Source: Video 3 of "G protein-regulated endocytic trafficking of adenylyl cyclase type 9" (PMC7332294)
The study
The authors use cultured human HEK293 cells to ask where in the cell the beta-2 adrenergic receptor (β2AR), its G protein Gs and the cAMP-producing adenylyl cyclases are located and active, using imaging, biochemistry and cAMP assays.

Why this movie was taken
It checks a drug approach used later in the cAMP experiments. A live HEK293 cell expresses Flag-tagged β2AR, labelled at the surface with an Alexa 555-conjugated anti-Flag antibody (red in the merge), and Nb80-EGFP (green in the merge), a nanobody biosensor that binds activated β2AR. The cell was pre-incubated for 20 min with 100 nM isoproterenol, a β2AR agonist; 10 µM CGP12177, a β2AR antagonist, is added at t = 0. Spinning-disc confocal, 37°C. Three panels show the same field: Nb80 (left, grey), B2AR (middle, grey), Merge (right; overlap appears yellow). The printed clock runs from about -150 to 299 s, about 1 s per frame (the general methods say every 3 s). No scale bar is visible.

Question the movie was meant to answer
How are Nb80-EGFP and β2AR distributed in the cell before and after the antagonist is added, and does either distribution change?

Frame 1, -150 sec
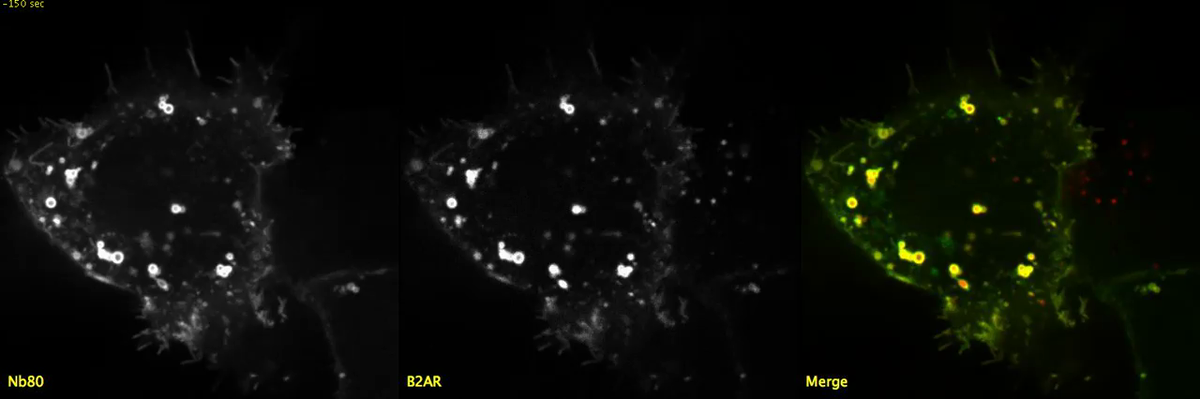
In this HEK293 cell, β2AR is in its agonist-driven state: it is active both at the surface and on endosomes. Isoproterenol binding shifts the receptor into a conformation that couples to Gs, which stimulates adenylyl cyclase to make cAMP. From other work, activated receptors are then phosphorylated, bind arrestin and enter through clathrin-coated pits into early endosomes. Nb80-EGFP is made in the cytosol and binds the cytoplasmic face of active receptor, so its position on a membrane reports activation there, while the anti-Flag label follows receptors that were once at the surface, whatever their conformation.

After 20 min of agonist, both markers line bright rings and clusters, probably enlarged or grouped endosomes seen in section, and more faintly mark the plasma membrane and its fine protrusions. Little Nb80 remains diffuse in the cytosol, as expected if most is receptor-bound. A few compartments carry relatively more receptor than Nb80, perhaps because their receptors are inactive or inaccessible; the receptor-only dots beside the cell may belong to a neighbour making little sensor.

CGP12177 competes for the ligand site, but it is hydrophilic and known to cross membranes poorly. The test is whether Nb80 leaves the surface, the endosomes or both.

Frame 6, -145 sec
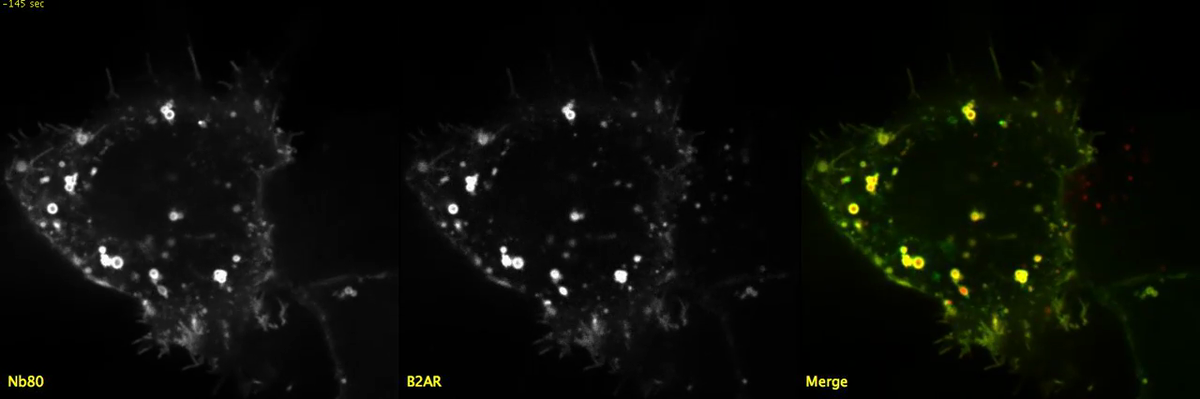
Receptor activation is holding steady while the endosomes carrying it shift about: the antagonist is still more than two minutes away, and Nb80 stays on both the plasma membrane and the endosome rings. As grouped endosomes rearrange by small steps, with the cluster near the cell's lower right side becoming more compact, Nb80 and β2AR move together. The sensor is therefore following receptor-bearing membranes. The vesicles stay in contact without visibly merging, which would fit tethering, with motors and cytoskeletal movement probably jostling them.

The endosome pair over the dark central region, probably the nucleus, dims in both channels. Loss of activation alone should release Nb80 but leave labelled receptor in place, so drift out of the thin optical section is the likelier cause. This gives a useful baseline: after CGP12177, inactivation should appear as Nb80 loss from membranes that still hold β2AR.

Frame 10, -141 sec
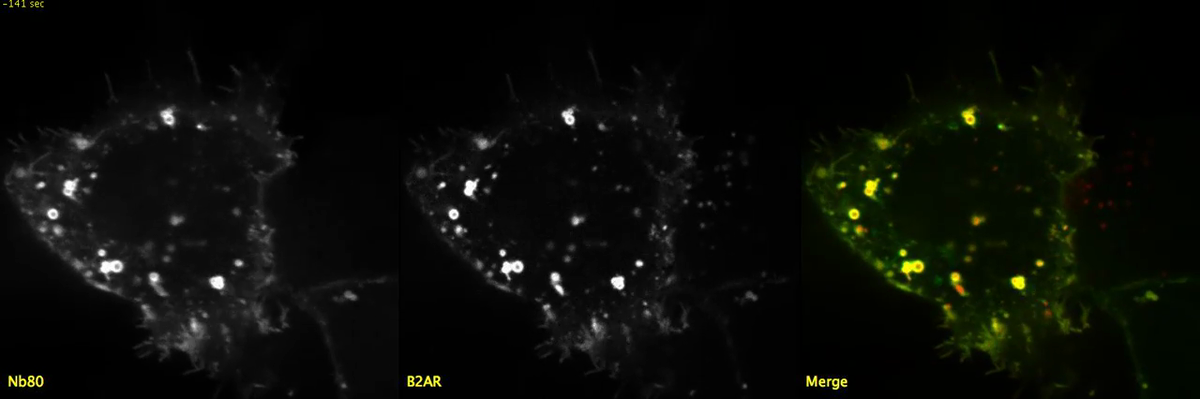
Two endosome groups extend short, thin projections, probably tubules forming from their membranes. One grows from the underside of the cluster on the cell's lower left over about 3 seconds, and another points from the cluster above it, while the main rings keep both Nb80 and β2AR. In other work, β2AR is sorted by SNX27 and retromer into endosomal tubules that return it to the plasma membrane (PMC8083963), so these may be recycling exits, although no carrier is seen to detach. A vesicle sliding behind the cluster could look similar.

Nearby, the compartment relatively rich in receptor but poor in Nb80 elongates and presses against the ring above it without clearly merging. Its imbalance has persisted, which fits a real difference in receptor state or sensor access.

Some endosomes seem to shift toward receptor signal at -141 s, but only because Nb80 alone is blurred in this single frame while β2AR stays sharp. A focus change would blur both, and inactivation would not smear Nb80 across the field, so this reports nothing about the receptor. Agonist-driven activation persists.

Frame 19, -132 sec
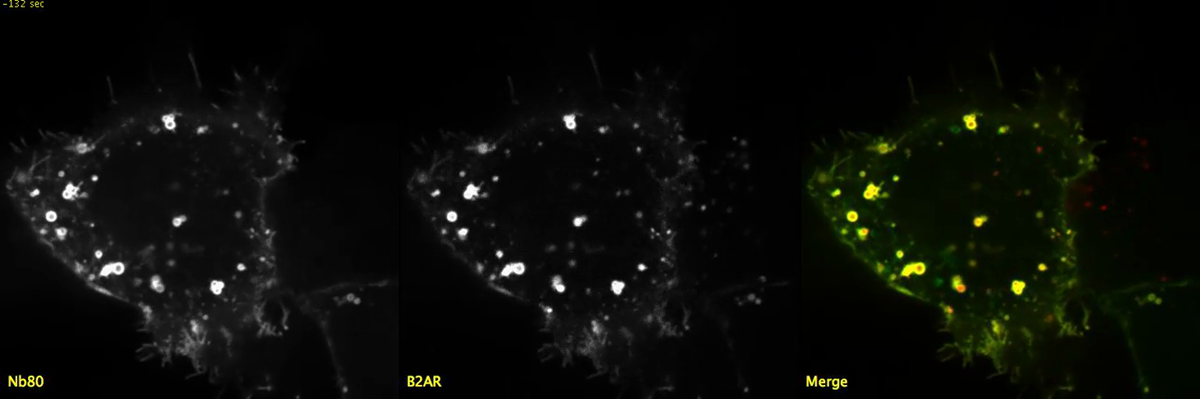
Agonist-driven activation persists on both the surface and the endosomes. The endosome pair over the probable nucleus brightens again in Nb80 and β2AR together, so its earlier dimming is best explained by drifting through the optical section. The Nb80 haze of -141 s is gone one second later, too fast for sensor to leave and rebind its membranes, and the surface and endosomes keep their previous balance of markers.

The projection beneath the lower-left cluster is short-lived: it is still present at -140 s but gone by -138 s. The tubule may have retracted, pinched off or left the optical section; with no departing carrier visible, recycling remains a guess. The cluster itself keeps both markers and lengthens slightly by the end.

The receptor-rich, Nb80-poor compartment shortens from an elongated body into a compact one within about 3 seconds, probably by relaxing or rotating. It stays pressed against its Nb80-richer neighbour, and their different marker balances remain distinct, arguing against full fusion and free mixing of receptors. Such endosome-to-endosome variation therefore exists before any antagonist, so each compartment is best compared with its own baseline.

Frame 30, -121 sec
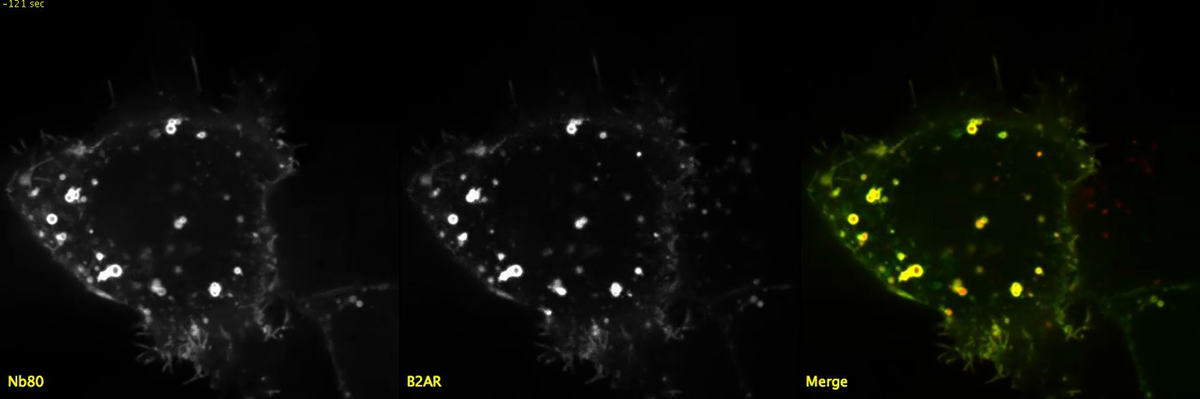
Agonist-driven activation continues, with Nb80 still on the surface and endosomes and no sustained rise in the cytosol, while the endosomes keep changing their packing. The three-lobed group at the cell's lower right becomes a compact oval, alternating between lobed and elongated outlines on the way. Vesicles rolling around one another would explain this reversibility better than stepwise fusion, though fusion cannot be excluded. At the top of the cell, the small membranes capping a ring spread sideways into a short tail by about -126 s; this could be a tubule or a displaced neighbour. The thin projection from the upper-left group persists, and no carrier visibly leaves.

A small compartment beside the probable nucleus brightens in β2AR but gains little Nb80, probably by moving into the optical section. Its receptors may be inactive or sequestered on internal vesicles, as in maturing late endosomes, where a cytosolic nanobody cannot reach them. Low Nb80 therefore need not mean ligand loss.

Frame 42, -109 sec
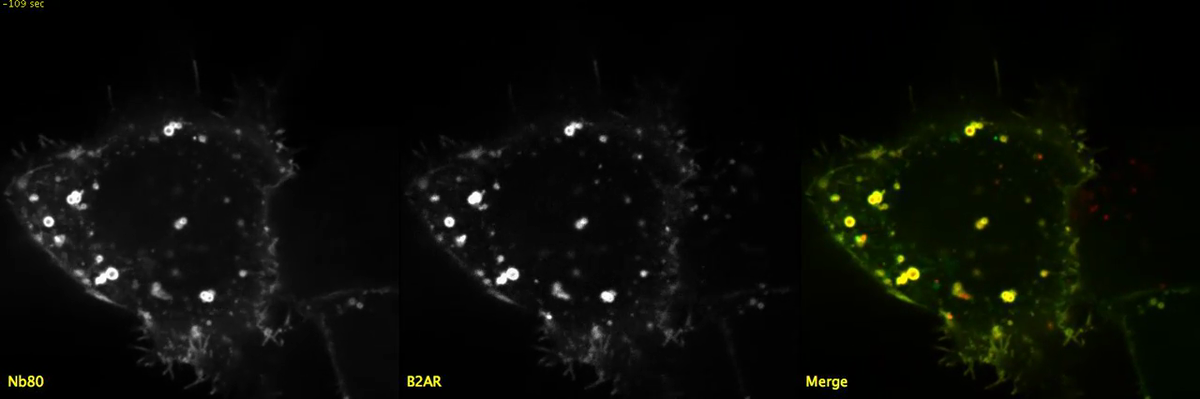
Agonist-driven activation remains steady, with Nb80 still on β2AR-bearing endosomes and the cell surface, while endosomal membranes keep remodelling. The small endosome beside the ring at the top of the cell tapers toward the ring by about -115 s, and a tiny Nb80-positive spot then appears at its tip and stands apart from it by -111 to -109 s. A tubule pinching off could produce this sequence, but both the taper and the spot carry Nb80 without detectable labelled β2AR, whereas the parent endosome carries both. The spot is therefore poor evidence for a carrier of active receptor: unlabelled receptor, aggregated sensor or a passing vesicle could explain it, and neither destination nor recycling is shown.

The lobed group at the cell's lower right turns from upright to nearly sideways while keeping its separate lobes, supporting rolling of attached vesicles over fusion. The Nb80-poor compartment and its neighbour spread again into an elongated, tailed shape, so their compact form was reversible too.

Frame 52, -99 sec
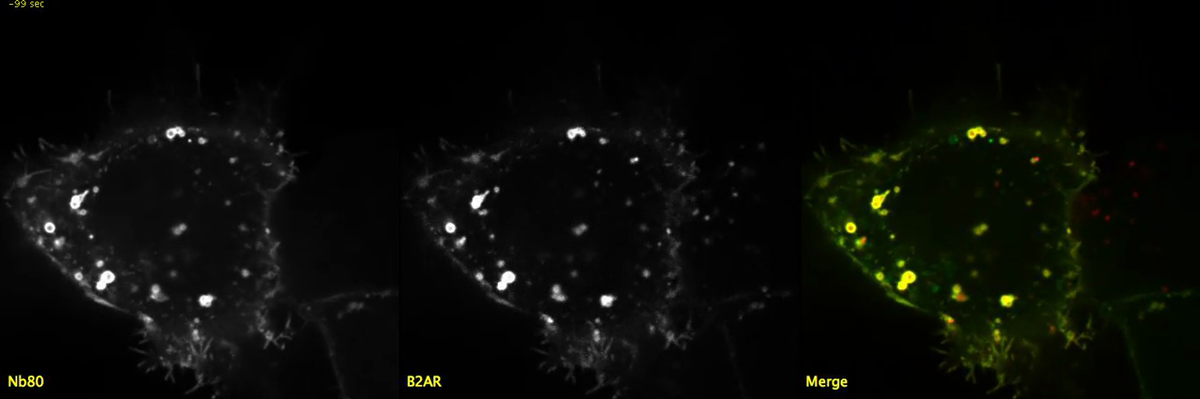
Agonist-driven activation holds steady, with Nb80 still on surface and endosomal β2AR, and the clearest endosomal tubule so far now forms. From about -104 s the upper-left endosome group extends a thin process toward a nearby small vesicle, and by -99 s it is straight and distinct in both channels. Nb80 along it suggests that β2AR remains active as it enters the tubule. Its straightness fits pulling by a microtubule motor, though that is a guess, and nothing visibly detaches, so it may be a recycling exit or a contact with the vesicle.

The tiny spot near the top ring stays between the ring and its neighbouring endosome for 10 s and still carries Nb80 without clear labelled β2AR, so it behaves less like a carrier departing with receptor.

In the lower-left cluster, the smaller lobe swings beneath the main ring without clearly merging, again suggesting tethered vesicles rolling around each other.

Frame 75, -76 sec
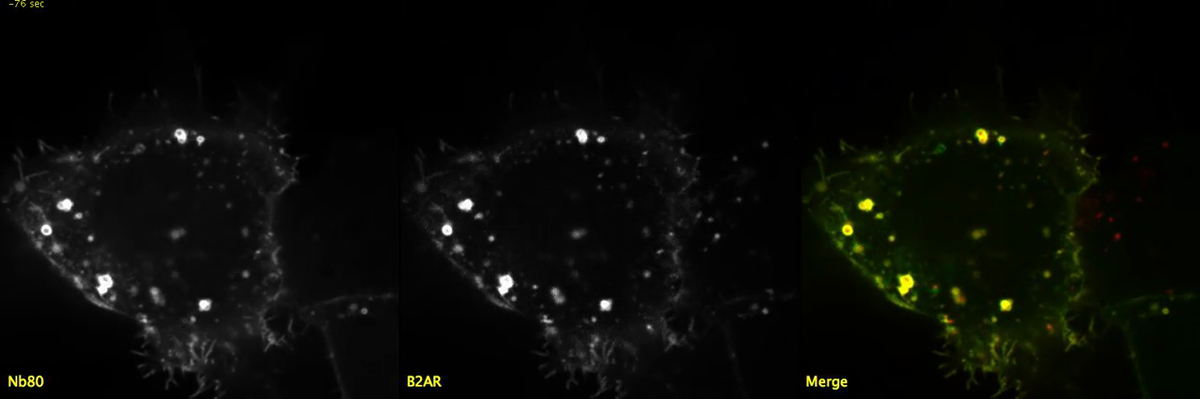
Agonist-driven activation persists, with Nb80 still on surface and endosomal β2AR, and the upper-left endosome takes back its tubule. The process is short and blunt by -95 s and gone by -91 s, while the small vesicle ahead of it stays behind and later dims. Tubule retraction into the parent endosome fits better than a completed recycling exit, although pinching off between frames or leaving the section remains possible.

The tiny Nb80-rich spot near the top ring closes on its neighbouring endosome and is no longer separate by about -88 s, when that endosome has an Nb80-rich edge. It probably docked or rejoined, weakening its case as a departing carrier.

The top and lower-left groups pack more tightly, consistent with continued rolling of tethered vesicles. Beneath the cell's upper edge, a faint ring-like structure keeps Nb80 with little labelled β2AR. Receptor missed by the surface antibody or nonspecific sensor binding could explain it, so Nb80 need not always overlap the antibody even before antagonist.

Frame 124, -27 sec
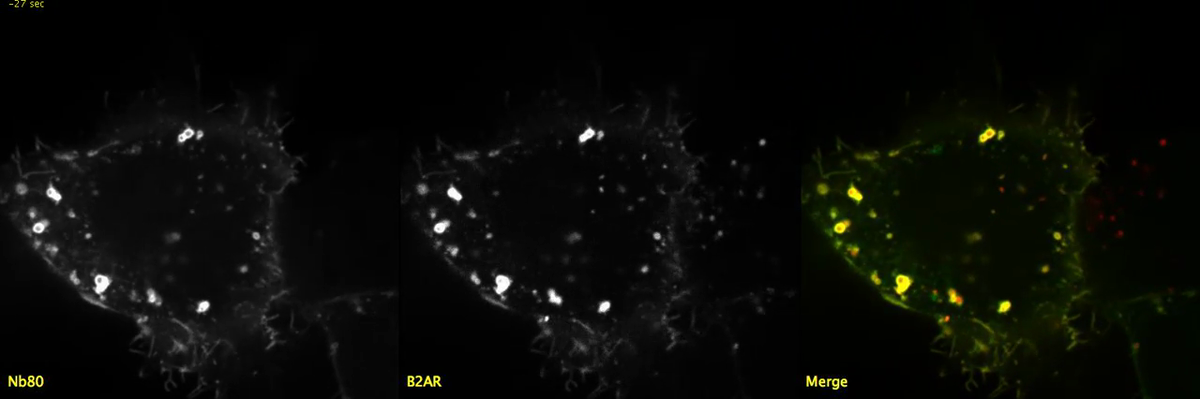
Β2AR remains active at the cell surface and on endosomes right up to the last half minute before antagonist. Nb80 still coats the receptor-bearing rings and plasma membrane without a cytosolic rise. Its signal relative to receptor has slipped by roughly a tenth since the start, but on surface and endosomes alike and without freed sensor appearing, which fits slow EGFP bleaching better than inactivation. The antagonist test is therefore best read as surface compared with endosomes, not as Nb80 brightness alone.

The endosomes carrying that receptor keep reorganising. The upper-left group creeps toward the nearby cell margin over most of the interval, and its neighbouring ring shifts less in the same direction, while the lower groups stay near their places. Such slow, local movement could reflect motors or cytoplasmic flow. The top group opens from a compact form into a chain with distinct rings, further evidence of tethered vesicles changing packing rather than fully fusing.

The receptor-rich, Nb80-poor compartment remains distinct beside its neighbour, confirming that their contact does not quickly equalise their membranes. Small receptor-rich spots come and go over the probable nucleus, most likely vesicles crossing the optical section.

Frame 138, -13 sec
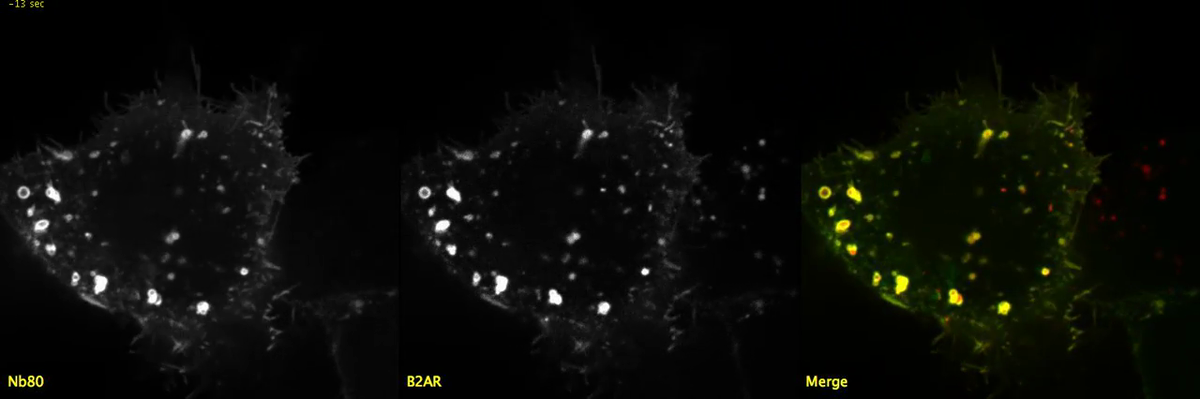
Β2AR remains active on endosomes and the surface in the last seconds before antagonist, and the top endosome group extends a new tubule. From about -22 s a thin process grows from its inner side toward the cell interior, and by -13 s it is a longer tail carrying both Nb80 and β2AR. It may be a recycling exit carrying active receptor, but nothing visibly detaches.

The abrupt change between -15 and -13 s is best read as a focus shift. The endosomes over the probable nucleus brighten, a blurred endosome near the cell's left tip resolves into a sharp ring, the top group's rings dim, and fine protrusions appear along the upper margin, in both channels. Part of the tail's apparent lengthening may come from this shift too.

The faint Nb80-rich ring is clearly visible again until -15 s, then dims with the shift, supporting movement through the section over real loss. The receptor-rich lobe remains beside its Nb80-richer neighbour. The focus is still moving at -13 s, so a baseline for the antagonist response should wait until it settles.

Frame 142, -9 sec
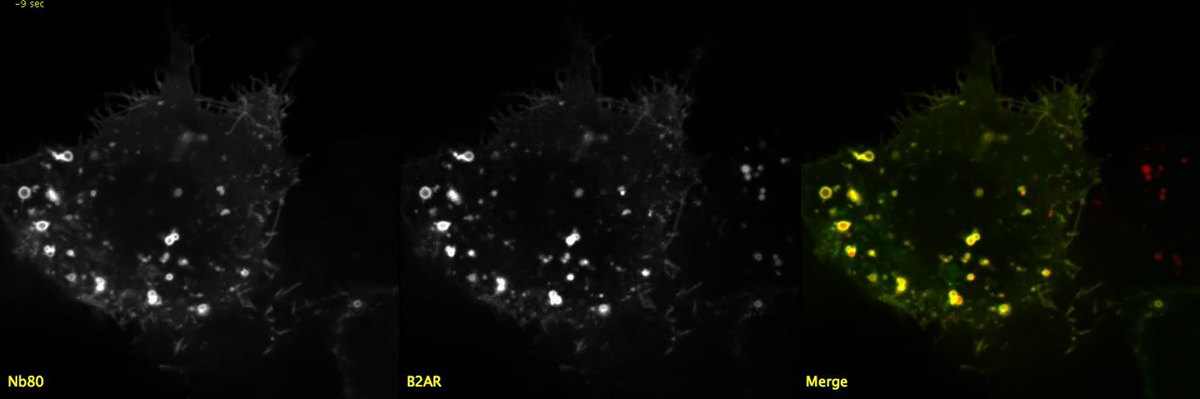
Β2AR is still active in both places, and the cell's apparent reorganisation over these four seconds is mostly the optical section settling at a new depth. The top endosome group and its tail fade together in Nb80 and β2AR, while the pair over the probable nucleus sharpens into two touching rings and fine surface protrusions emerge along the upper margin. Antagonist could not produce this pattern, and the tail's fading is not evidence of retraction or recycling. The new depth shows far more surface membrane with both markers on it, which makes this the first suitable baseline for the antagonist.

It also shows an endosome near the upper-left margin as a ring with a short, thick neck, perhaps a tubule or an adjoining vesicle, carrying both markers. On the opposite side of the probable nucleus, a receptor-rich spot sits against an Nb80-richer vesicle without mixing, like the lobe followed earlier. A diffuse Nb80 patch above that lobed group contains little labelled receptor; it may be a pool of unbound sensor, or membrane whose receptor the surface antibody never labelled.

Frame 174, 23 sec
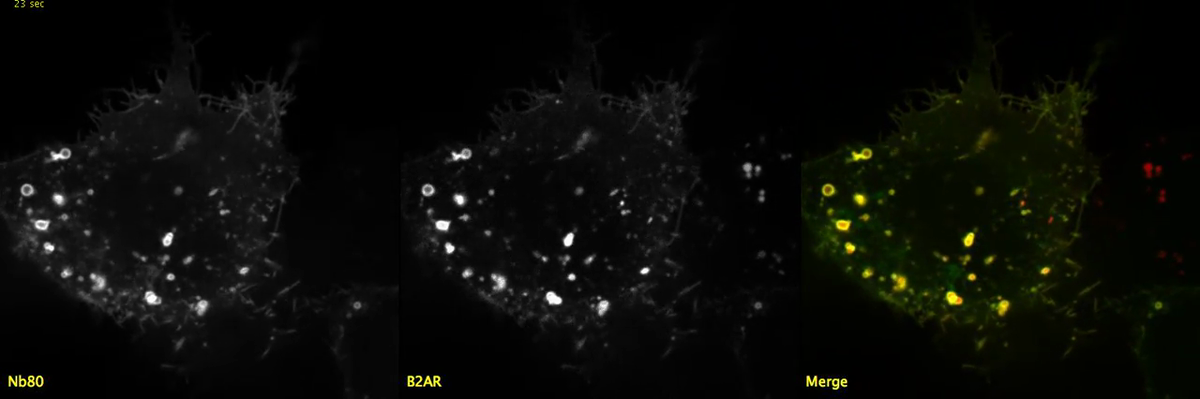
Twenty-three seconds after CGP12177, β2AR still appears active on both the surface and endosomes. Nb80 remains on the endosome rings and fine surface protrusions, with no clear rise in the cytosol. Early persistence does not show that either pool is protected: the drug must mix and reach the receptor, and isoproterenol must dissociate before CGP12177 can take its site. Nb80 is known to stabilise the high-affinity, agonist-bound state, so the sensor may itself slow this exchange.

Endosome remodelling continues across drug addition. The blurred top group's tail is visible again from about -4 s and lengthens inward by 23 s, supporting my view that its fading was not retraction. The neck on the upper-left ring grows small lobes and looks forked by 18 s, perhaps a branching tubule or docked vesicles. The lower-left cluster loosens and dims in both channels, which fits unpacking or defocus better than receptor inactivation.

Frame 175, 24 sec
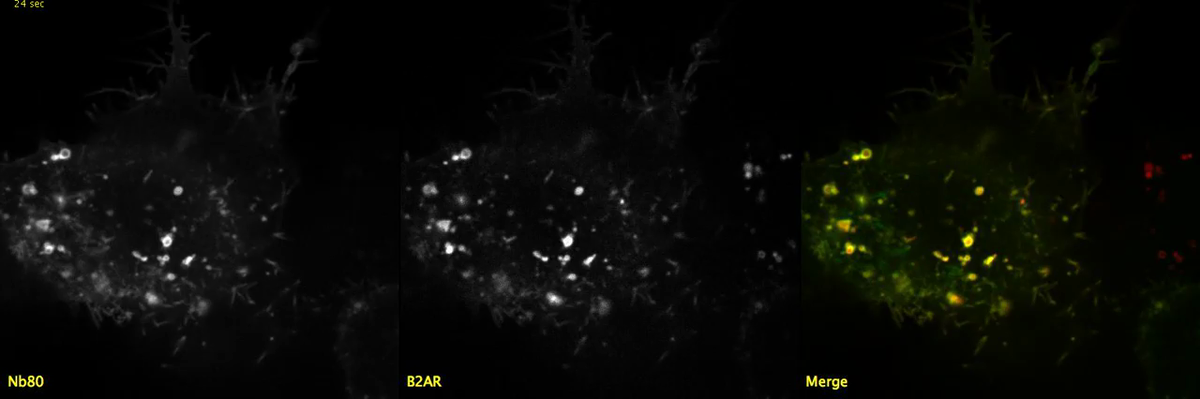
Β2AR remains active on both endosomes and surface protrusions, and the sudden rearrangement is a focus jump that exposes another depth of the cell. Within one second, endosomes near the left margin and the lower groups blur while some of the vesicles over and below the probable nucleus sharpen, in Nb80 and β2AR alike. Antagonist should instead release Nb80 while leaving labelled receptor on the same membranes. The newly sharp membranes still carry Nb80, as do the branched protrusions around the cell's upper stalk, so neither pool has clearly inactivated.

Diffuse Nb80 patches with little receptor look more prominent toward the left and beneath the nuclear region. One was present before the drug, so they probably belong to this depth; early release by CGP12177 is possible but cannot be separated from the jump. The lower group's receptor-rich side persists through the blur. A single frame at a new depth is no basis for judging Nb80 loss.

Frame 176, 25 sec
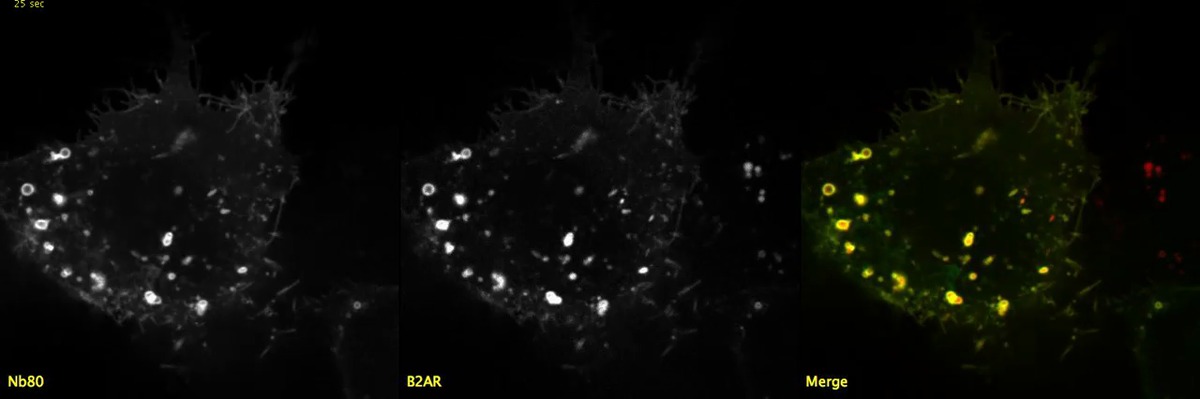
Β2AR remains active on endosomes and surface protrusions 25 s after CGP12177, as the focus returns most of the way to the earlier depth. The endosomes near the left margin and the lower groups regain bright rings carrying both Nb80 and β2AR, so their blur a second earlier was not inactivation. The vesicles over the probable nucleus dim in both channels as they leave the section. The top group reappears only as a blur with its thin tail, which argues against the tail having retracted or detached.

The diffuse Nb80 patches weaken on the left, though one persists faintly beneath the nuclear region. That depth dependence, rather than a growing cytosolic pool, weakens the case for early antagonist-driven release. The lower group again resolves into a receptor-rich lobe against its Nb80-richer neighbour, still unmixed. The protrusions keep the same balance of Nb80 to β2AR as before the drug, so surface receptor has not measurably responded yet.

